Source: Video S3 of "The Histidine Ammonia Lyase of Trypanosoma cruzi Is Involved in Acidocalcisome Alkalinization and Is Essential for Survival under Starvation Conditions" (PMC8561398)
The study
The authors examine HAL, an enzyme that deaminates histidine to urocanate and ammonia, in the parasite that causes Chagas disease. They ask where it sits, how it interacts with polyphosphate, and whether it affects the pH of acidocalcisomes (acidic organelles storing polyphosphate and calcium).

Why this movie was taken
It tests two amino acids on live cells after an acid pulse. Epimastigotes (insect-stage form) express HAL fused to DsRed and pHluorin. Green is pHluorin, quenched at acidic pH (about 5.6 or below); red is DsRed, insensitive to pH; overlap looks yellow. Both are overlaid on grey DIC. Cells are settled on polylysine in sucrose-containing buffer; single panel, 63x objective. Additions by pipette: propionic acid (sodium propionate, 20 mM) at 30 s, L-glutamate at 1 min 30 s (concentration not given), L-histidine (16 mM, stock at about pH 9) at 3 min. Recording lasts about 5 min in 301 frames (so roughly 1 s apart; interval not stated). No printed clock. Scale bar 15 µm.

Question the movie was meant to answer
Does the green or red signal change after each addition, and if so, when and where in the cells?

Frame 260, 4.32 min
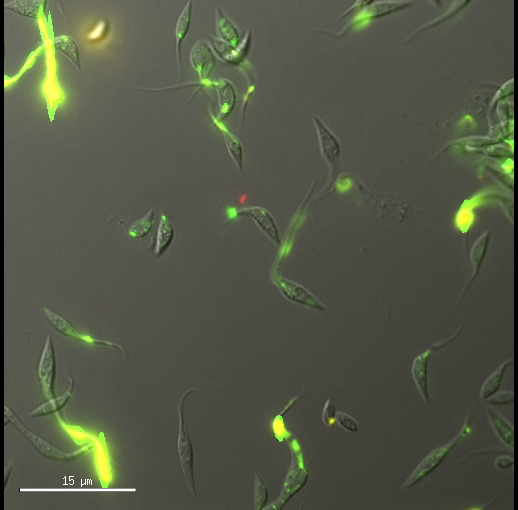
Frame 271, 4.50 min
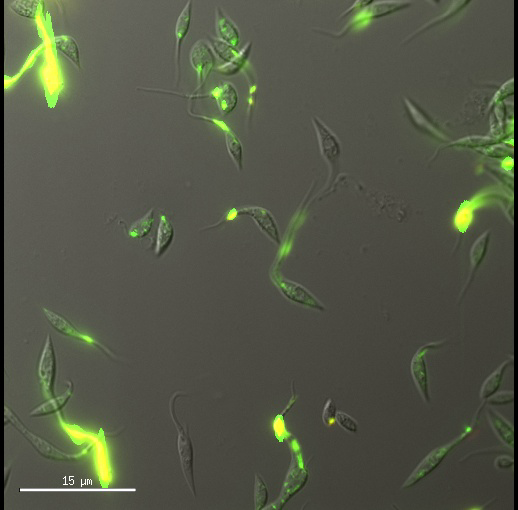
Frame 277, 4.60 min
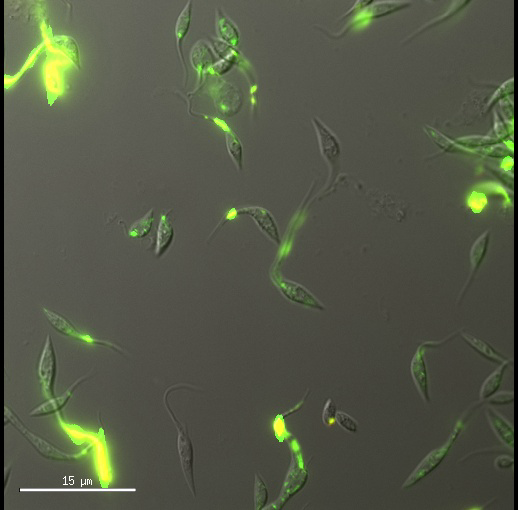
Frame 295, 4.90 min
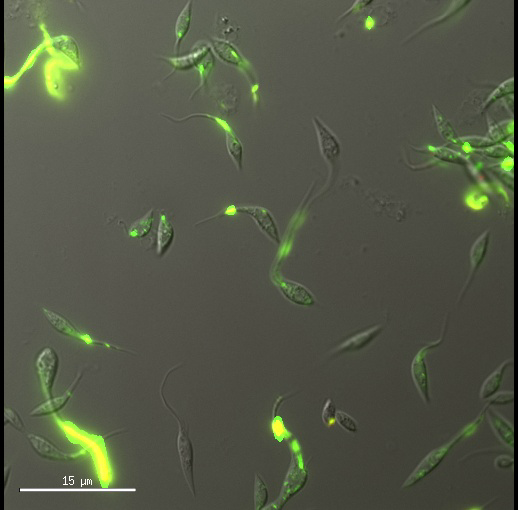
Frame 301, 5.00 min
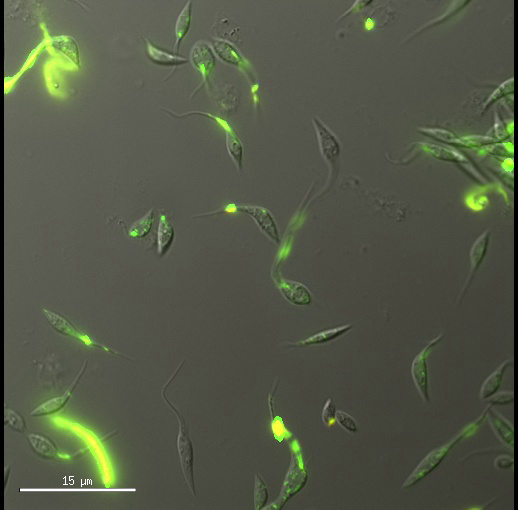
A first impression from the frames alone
Some HAL reporter survives lysis in a flagellar extension and a compact body, unlike the diffuse pool. Seen: the body above the lower-left extension becomes granules at about 4.95 min, yet the extension relaxes into a smooth arc and keeps most pHluorin and DsRed for the last seconds. The upper-edge cell likewise leaves a compact pHluorin-bright remnant from 4.85 min to the end. In the looped cell and the cell at the crowded group's edge, diffuse signal goes within a second or two and the remnants fade within about 10 s. Inference: the retained pool is either sealed behind a resealed flagellar membrane or packed into an assembly such as filaments or overexpression aggregates. The observation ends only about 3 s after the lower-left lysis, so slower leakage is possible.

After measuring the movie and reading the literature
Some enzyme deposits outlast the parasite's rupture
When parasites over-producing a doubly tagged histidine enzyme burst, some lose the glow within seconds while others keep a bright remnant in or near the flagellum, but whether that remnant is clumped protein or a slowly leaking tube is untested, and the tags alone could cause clumping.

The deciding tests are missing. No membrane dye, detergent step, bleaching, tag-only or monomeric-tag live control exists in these files, and the one pixel test I had for an opened deposit failed its control. What follows is therefore mainly description.

Seen: parasites burst late in the histidine phase of S3, and the reporter's fate differs from cell to cell. Of eight ruptures followed, four leave a bright remnant to the last frame and four lose most or all of theirs. The remnants were watched for only about 3 to 28 frames. The lower-left extension keeps about 96% of displayed red over three frames, but clipped pixels fall from 24% to 6% of its bright area, so hidden loss has begun. The upper-left extension, not used by the first reader, stays bright for 28 frames while its clipped red falls from 325 pixels to 3. The upper-edge body keeps 77% of green in a simple box but 57% in pixels that never clip. The looped cell empties with a time constant of 4-5 frames.

S4 is more telling but gives a single positive. One of seven measured sites persists: its flagellar outline disappears at frames 51-52, its bright segments contract into wavy threads, and these stay for about 130 frames with red loss no faster than early bleaching. The other six disperse within one to three frames. Compactness therefore does not predict survival. S1 and S2 show no rupture of a labelled cell in the sampled frames.

Untested: why. I first read the evening-out of green/red in the S4 remnant as exposure to a common medium. Blurring the frames before rupture nearly reproduces it, and the segments had already converged, so I drop that argument. Threads without a visible outline still favour a cohesive deposit in that one cell, at about 50%; for the S3 remnants a slowly draining tube is the better guess.

If aggregation is right, the dull cause comes first: HAL is a homotetramer, DsRed a tetramer, and the fusion was made in an expression plasmid. The nearest paper I opened shows CypA-DsRed staying in permeabilised virions when CypA-mRFP leaks at once. What is left as new is only the variation among burst T. cruzi cells. The source paper reports bursting in S4 and concedes that tags may disturb the enzyme, but I found no mention of remnants in the passages and figures read. Native HAL does pellet with acidocalcisomes, which fits vesicles as well as clumps. A native assembly is not excluded; I give it 6%.

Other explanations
(1) Flagellum partly sealed or narrow-necked, draining slowly: about 50% for the S3 remnants, 20% for the persisting S4 cell. For: smooth tube outline, slow post-rupture loss at upper left, the loop emptying in seconds. Against in S4: outline lost and threads remain, though loss of a DIC outline does not prove that no membrane remains. 
(2) Display clipping and overload exaggerate retention: about 35% as a contributor in S3; cannot explain the S4 remnant, where green is not clipped after frame 52. 
(3) Reporter inside surviving vesicles or acidocalcisomes: about 15%. Fig. 2B finds native HAL strongly in the dense pellet after lysis, which fits vesicles and equally dense clumps; continuous wavy threads argue against. 
(4) Native HAL filament or polyP-HAL condensate: about 6%; nothing here separates it from tag-driven clumping. 
(5) Light from an intact crossing cell: about 5-10%, chiefly upper left, where a neighbour overlaps.

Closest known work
PMC4913920 (opened), nearest known: after saponin, CypA-mRFP leaks from virions instantly but tetrameric CypA-DsRed stays, because DsRed oligomerises its partner. Same: DsRed-tagged protein retained after a membrane is opened. Differs: retention there is by binding HIV capsid; here no binding partner is known and most deposits disperse. Left as new: only the description of cell-to-cell variation for HAL-DsRed-pHluorin in burst T. cruzi. 
PMC8561398 (source, opened): same movies; bursting, not retention. 
PMC6290977 (opened): Anthozoa red proteins oligomerise and may change partner behaviour. 
PMC12203737 (opened): TcHAL homotetramer, cytoplasm and acidocalcisomes; no deposits in the passages read. 
Titles/abstracts only: PMC5342341 (DsRed aggregates in mouse), PMC7479153 (GFP-Drp1 puncta), PMC5405848 and PMC6221361 (enzyme filaments), PMC4870996 (flagellar membrane fusion). 
No search result described HAL filaments or lysis-resistant HAL deposits.

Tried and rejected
Withdrawn after a control: narrowing of green/red as evidence of exposure to the medium (blurred pre-lysis frames give nearly the same spread). Rejected: that the lower-left extension demonstrably keeps its pool (3 frames, falling clipping); that compact deposits generally resist lysis (6 of 7 S4 sites vanish); duplicated frames. Never-clipped-pixel sums do not settle retention: lower left rises to 140% red as the arc moves and pixels differ in position, upper-edge body falls to 57%. A tile scan flagged 11 of 19 bright S2 tiles as losing signal by the end; viewing frames 430-546 shows stage shift and defocus with intact, labelled cells, so that scan is not a rupture detector. Early loop and upper-right S4 boxes missed their targets and were redone. Group-cell boxes include bright neighbours, so their plateaus are not counted as retention. Green is not used as a quantity in S4 because pHluorin responds to pH.

